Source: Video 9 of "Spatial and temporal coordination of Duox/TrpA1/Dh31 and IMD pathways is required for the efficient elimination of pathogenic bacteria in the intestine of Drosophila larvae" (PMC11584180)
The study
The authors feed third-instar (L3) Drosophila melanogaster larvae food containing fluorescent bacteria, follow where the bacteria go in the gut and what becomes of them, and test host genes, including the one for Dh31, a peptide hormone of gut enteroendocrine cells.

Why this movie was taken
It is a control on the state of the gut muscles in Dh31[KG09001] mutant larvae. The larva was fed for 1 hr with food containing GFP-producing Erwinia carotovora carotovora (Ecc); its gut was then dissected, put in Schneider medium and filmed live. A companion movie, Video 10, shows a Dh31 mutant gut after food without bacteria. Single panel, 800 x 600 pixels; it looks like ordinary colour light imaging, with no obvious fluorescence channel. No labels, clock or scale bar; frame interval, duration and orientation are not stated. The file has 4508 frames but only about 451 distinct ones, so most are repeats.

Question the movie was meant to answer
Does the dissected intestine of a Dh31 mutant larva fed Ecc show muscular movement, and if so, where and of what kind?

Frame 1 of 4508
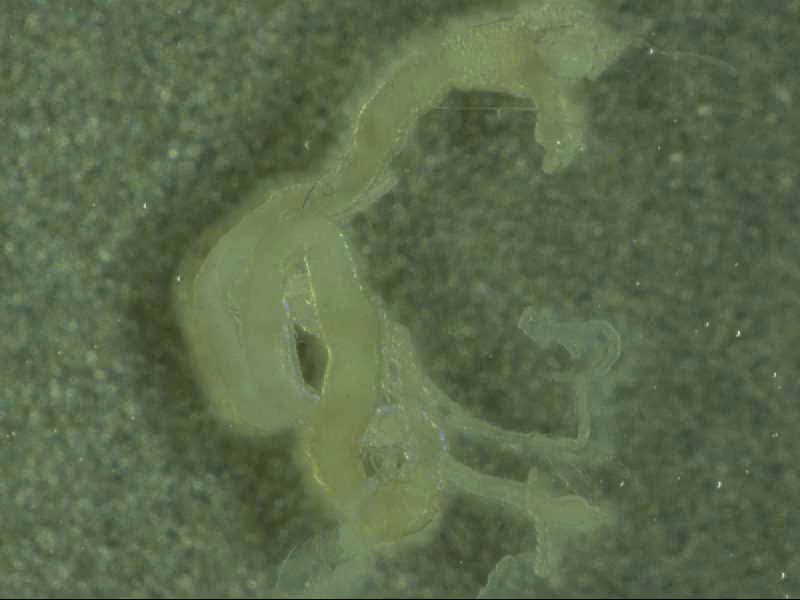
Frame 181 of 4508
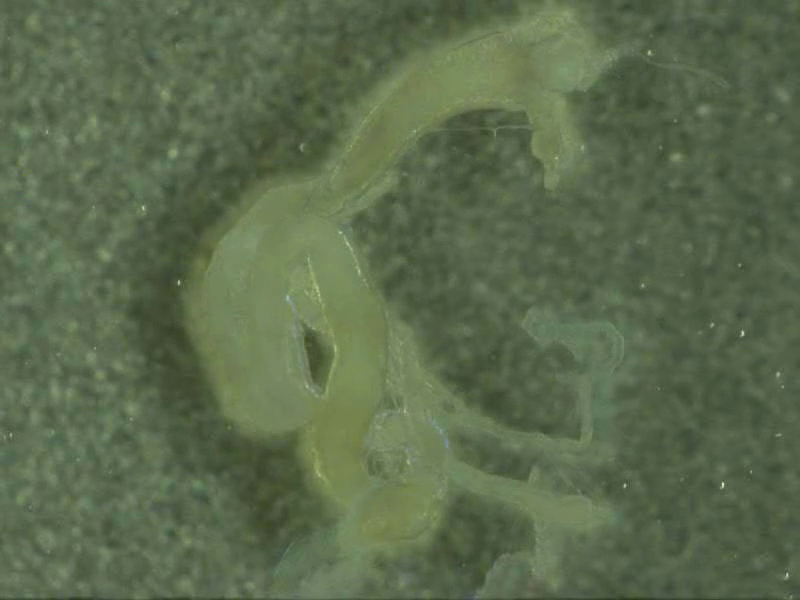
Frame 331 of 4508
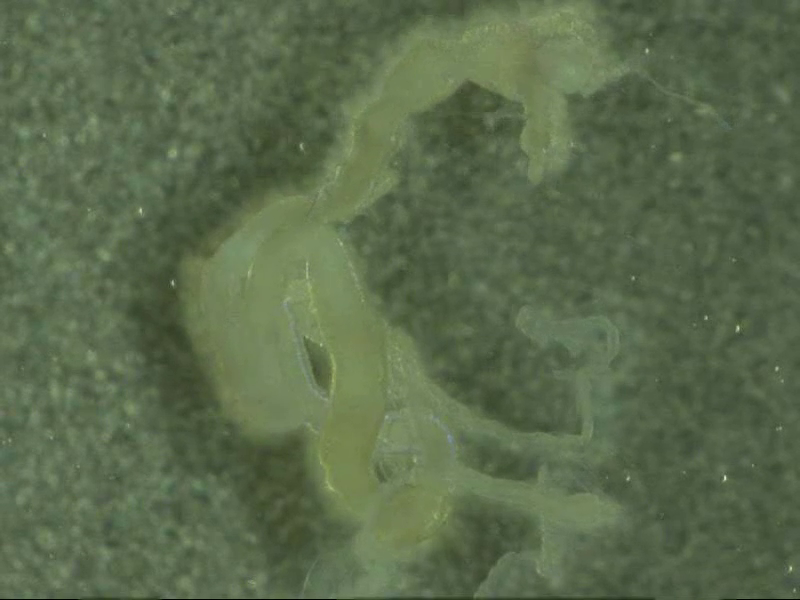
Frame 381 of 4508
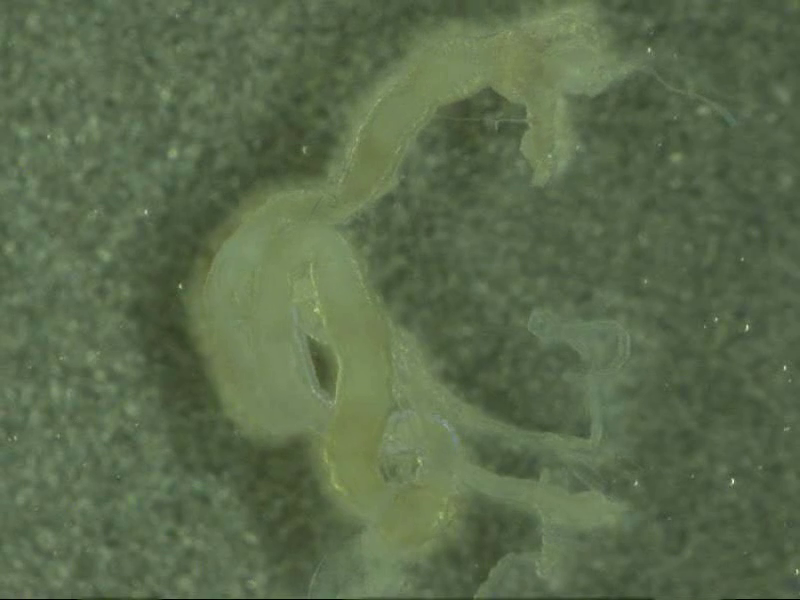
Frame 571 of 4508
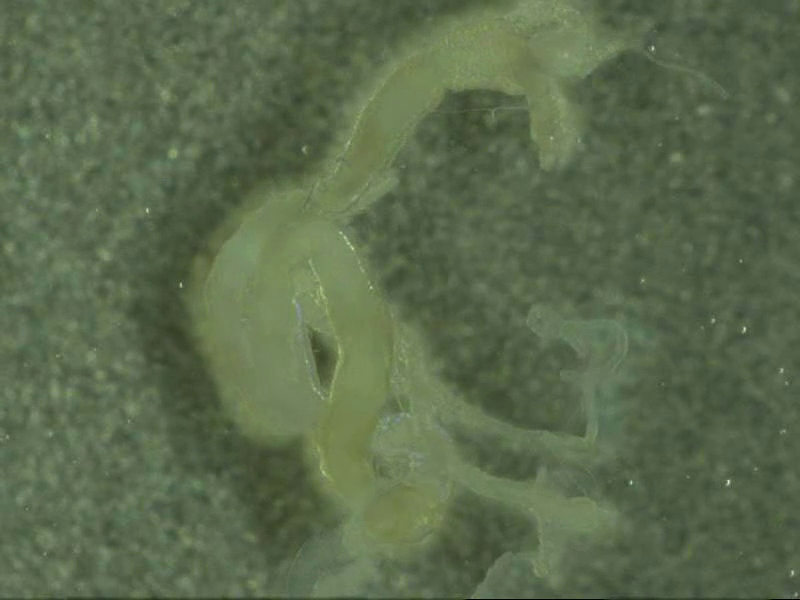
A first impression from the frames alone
Limb waves end at the limb's base and are not seen to enter the coils. Seen: the notes follow nearly a hundred narrowings from the caecum to the limb's base, but no matching beat-by-beat narrowing continues along the coils, which change on their own slower schedule. Established: in other work, peristalsis at the junction of anterior and acid midgut depends on local Dh31. Inference: the base could be a functional block that relates to the mutation. It could equally be an ordinary regional boundary, or the tight bend could hide the wave. This is the place where a specific mutant defect would be expected, even though the anterior limb looks vigorous.

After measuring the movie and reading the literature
Mutant gut waves weaken before the bend
In two dissected guts from fly larvae lacking the hormone Dh31, squeezing waves set out strongly from the front end and weaken well before the first bend, and no clear matching squeeze is seen in the coils beyond; no normal gut was filmed, so the mutation cannot be blamed.

The larval midgut begins at the caeca, runs back as the anterior midgut, and bends at a narrow junction thought to act as a valve, where Dh31 cells sit. The source authors filmed two Dh31 mutant guts to show that their muscles work, and report strong contraction waves. The first reader proposed that these waves run to the limb's base and stop there.

What cannot be decided comes first. There is no film of a dissected normal gut, so neither the mutation nor the dissection can be named as the cause.

In the main movie about 97 waves start near the caeca. Counted separately at each place, dents fall to 64 at mid-limb, 32 further on and 6 near the base. Following each wave, 61 of 94 pass the 235-degree mark and 33 of 94 reach 225, against 40 and 22 by chance; reaching 215 or beyond is at chance level, or just above it with a looser threshold. The waves weaken gradually; there is no sharp gate at the base. Tube width near the base is too noisy to rule out small squeezes under about 2-4 px, and the base region as a whole does respond, partly by sway.

In the coils of the main movie no fixed-delay response follows the waves, whether all 94 or the 33 long ones are averaged. The test would have found half a pixel per wave. It could miss variable delays or motion removed by compression.

Video 10, one gut without bacteria, shows the same weakening: 110 dents over 0.8 px near the caeca side, 60 at mid-limb, 11-20 on the stretch before the base. The bend lies in view there, so concealment is not the main reason. But this movie also speaks against a full stop: a 0.2 px wave carries on with growing delay, and the wide segment past the bend shifts by 0.2 px four samples later. Over half of that shift is rigid, which suggests a tug, but weak coupling remains possible.

The link to Dh31 rests on earlier work. In the same allele, junction contractions fell to 1.6 per minute from 10.7, and the mutant movie is described as having little motility there. Weakening on the way to a quiet junction fits that, but so does an ordinary regional gradient.

So the observation is right about the count and the main movie's coils, wrong about where the waves end, and its meaning is untested. The useful residue is a caution: "robust waves" in Videos 9 and 10 describes the front of the gut in two animals and does not show normal movement at the junction. The same tracing in wild-type guts would decide it.

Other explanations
(1) Sharp functional block exactly at the base (first reader): against, peak counts already fall from 97 to 32 before it; 0.1.
(2) Ordinary regional difference also present in wild type: cannot be tested here; 0.4. The earlier wild-type junction rate of ~10.7 per minute does not say whether those beats arrive from the front.
(3) Dissection: the source says muscle tethers are typically lost; stretch and lost innervation could shorten waves; untested; 0.2, may overlap with (2).
(4) Measurement: low contrast, codec block steps and noisy base width hide small motion. Against: injected 0.5 px recovered, though injected after decoding. 0.15 for the whole effect, higher for the last part of the limb.
(5) Bacteria-dependent: against, same weakening without bacteria; one gut per condition.
(6) Weak propagation through the bend, below detection: supported in part by Video 10 (delay grows to lag +5 at x=488; wide segment lag +4); 0.3.

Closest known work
PMC2933646 (LaJeunesse 2010; opened). Same: larval midgut and same allele; Dh31[KG09001] junction contractions 1.6 +/- 1.6 per min (n=23) against 10.7 +/- 3.1 for w1118 (n=33, a temperature-treated group); its mutant movie is described as having little motility at the junction; after ablating the Dh31 cells, motility elsewhere appeared unaffected. Left as new: a measured profile of anterior waves weakening on the way to the junction, in two mutant guts, without a wild type.
PMC11584180 (source; opened): waves are robust; where they stop is not stated.
PMC6138423 (adult gut, Dh31/CGRP contractions after ingesting bacteria; abstract only): adult, contraction and not propagation.
Searches in checks returned no other measurement of wave extent in the larval Drosophila midgut.

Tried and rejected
Power spectra by region: not decisive. Colour segmentation: chroma too blocky. First outer-edge trace followed the halo; its width kymograph was discarded. Base width from bright lines: too noisy, dominated by sway. Rate-dependent travel (waves after a pause go further): extent against preceding interval rho -0.15, p 0.16; long against short gaps p 0.056; amplitude at 222-230 deg rho 0.25-0.26, p 0.012-0.014 uncorrected; not claimed. Video 10 trace at x<455 unstable, not used.

